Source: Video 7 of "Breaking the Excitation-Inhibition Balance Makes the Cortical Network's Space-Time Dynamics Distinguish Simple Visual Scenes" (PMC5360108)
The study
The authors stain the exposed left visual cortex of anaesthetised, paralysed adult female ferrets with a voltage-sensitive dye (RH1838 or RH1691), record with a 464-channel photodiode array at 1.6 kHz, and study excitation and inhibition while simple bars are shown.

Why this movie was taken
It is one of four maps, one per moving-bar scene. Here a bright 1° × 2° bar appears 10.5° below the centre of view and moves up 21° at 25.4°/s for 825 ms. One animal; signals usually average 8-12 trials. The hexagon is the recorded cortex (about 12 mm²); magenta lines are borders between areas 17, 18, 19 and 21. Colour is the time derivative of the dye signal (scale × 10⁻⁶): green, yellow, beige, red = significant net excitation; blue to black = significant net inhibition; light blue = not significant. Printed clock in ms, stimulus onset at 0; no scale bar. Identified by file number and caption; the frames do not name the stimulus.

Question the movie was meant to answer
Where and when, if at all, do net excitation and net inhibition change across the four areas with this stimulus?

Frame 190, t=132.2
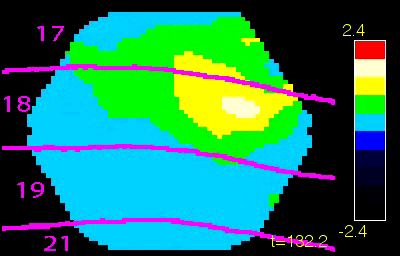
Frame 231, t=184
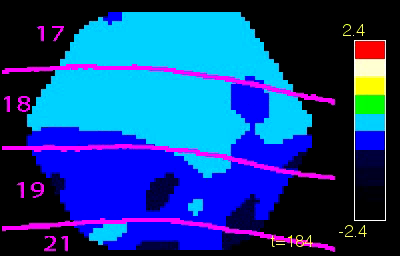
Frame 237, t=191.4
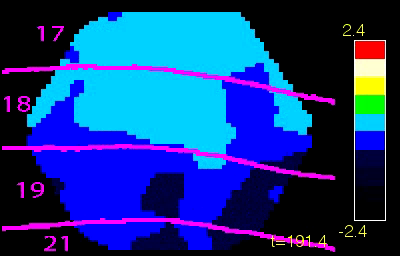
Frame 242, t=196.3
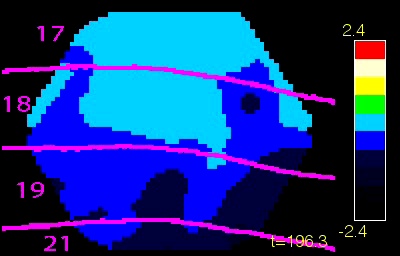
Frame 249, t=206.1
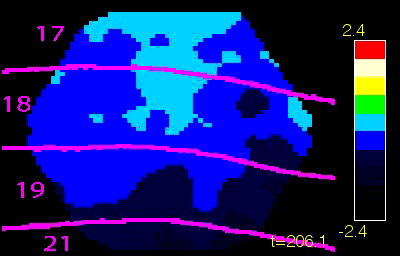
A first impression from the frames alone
Net inhibition starts in cortex of area 19 that never showed significant excitation. Frames: excitation in 19 occupies a strip continuous with 21, the entry flank and the 18/19 border (83-117 ms); the opposite half of 19 stays non-significant. Yet the first falling sites (142 ms) and the largest falling zone (152-174 ms) lie in that half. Inference: with no visible evoked rise to lose, simple repolarization is a poor explanation. Active suppression or withdrawal of ongoing excitation in cortex not yet driven by the bar fits better. The notes treat the decline as following a plateau throughout 19/21, which these sites do not visibly have. A subthreshold rise or resumed early drift remains possible.

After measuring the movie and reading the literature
Fall begins where no rise reached threshold
In one visual area of one ferret, the dye signal first falls significantly in a patch with no significant rise after the bar appeared, but the patch leads by only a few milliseconds, loses its lead at a stricter cutoff, and does not lead in three other scenes, so active suppression is not shown.

Two tests that would decide the matter cannot be run: raw dye traces against the pre-stimulus level, and blank trials. Two that could be run went against a special start of inhibition. At the next deeper class excited sites fall first (only 2 of the 14 earliest area-19 blocks are never-excited), and in Movies 4 and 5 none of the 14 earliest blocks is never-excited. Movie 6 has no never-excited block.

The observation is right at the movie's own cutoff. When the bar enters from the lower field, area 19 is first excited along a strip joined to area 21 and along the entry flank; 45% of its pixels become significant. At 142 ms all falling pixels lie in the remainder, and 11 of the 14 earliest blocks are never-excited. The left never-excited blocks fall at a median 149 ms, excited blocks at 161 ms. By 174 ms both groups are equally covered. All 79 never-excited blocks eventually fall. The patch lies within about half a millimetre of excited cortex and is itself excited at 647 ms.

The interpretation is not supported. 'Not excited' means slope within 1 x 10^-6 after a 40 ms Gaussian. This average is also already falling over 65% of the cortex at 18 ms, too early for vision, against 1-6% in the other movies. In a simple simulation, responses that return exactly to baseline rarely look 'unexcited, then inhibited' without drift (2 of 576), but often do with a modest decline (275 of 576 at -0.4 x 10^-6). I favour weak excitation on a declining shared signal; this is inference. Against it: longer early decline goes with later second decline in never-excited blocks (rho 0.30, p 0.008), and a rough integration suggests the patch ends below its 45-ms level. Drift could cause that too, but so could suppression.

The paper prints the moment in Figure 4 at 150.7 ms without comment, and writes that excitation always preceded the first inhibition. Figure 6D's traces begin negative together. Figures 1, 2, 3, 5, 7 and 8 do not show this patch. The nearest earlier paper opened, Harvey and Roland 2013, reports net decreases before occlusion in areas 17/18, after an earlier rise.

What remains is a small, printed but undiscussed exception in one average from one animal. Its cause is untested.

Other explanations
1) Active suppression or withdrawn ongoing drive without prior depolarisation (about 10%). FOR: from nominal cutoffs, the fall in the leading patch is at least about 120 units and a hidden rise after 45 ms at most about 93, so the signal probably ends below its 45-ms level; the left patch falls for about 110 ms. AGAINST: drift gives the same undershoot; lead absent in V4 and V5 and reversed at the deeper class; authors say NINH cannot separate the two currents. 2) Residual heartbeat, haemodynamic or slow global signal alone (about 13%). FOR: NINH peaks near 18, 235, 549, 765 ms over most of the hexagon. AGAINST: ECG-triggered and blank-subtracted, unevenly spaced, early phase not shared by other movies. 3) Subthreshold spread without drift (about 7%): 2 of 576 simulated cases. 4) Display or splice fault: not seen; the same map is printed in Fig 4.

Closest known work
Nearest: PMC5360108 (source, opened): same frame in Fig 4, undescribed. PMC3691547 (opened at passages), Harvey and Roland 2013: dV/dt at the centre-of-view site fell before the bars' occlusion was mapped there, read as less excitation or more inhibition. Same: net decrease ahead of the object. Differs: areas 17/18, two bars, on top of an earlier rise. PMC2936513 (opened at passages): neural field model of dye signals with suppression relative to linear superposition; differs: cat, line-motion, not a fall at unexcited sites. Left as new: only the unremarked local exception, at the paper's cutoff and in one average, to its statement that NEX always comes first. Searches found nothing closer; V1 surround suppression and suppressive waves are remembered, no paper on them opened.

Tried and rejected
Needed tests not possible: raw VSD against pre-stimulus level, blank trials, same scene in a second animal, conductances. Tests that went against the finding: deeper-class order (reversed, 2/14), repetition of the lead (0 of 3 movies; V6 uninformative). Tests that went against my explanation: early NINH as a fixed spatial template (rho +0.30 in never-NEX blocks, wrong sign; +0.13 n.s. in all of area 19); subthreshold response without drift (2/576); bounded integration favours a fall below the 45-ms level (depends on nominal cutoffs). Positive control: the classifier recovers the strips and the 647 ms NEX in the same patch. Unresponsive or unstained patch: rejected (excited at 647 ms and in other movies).

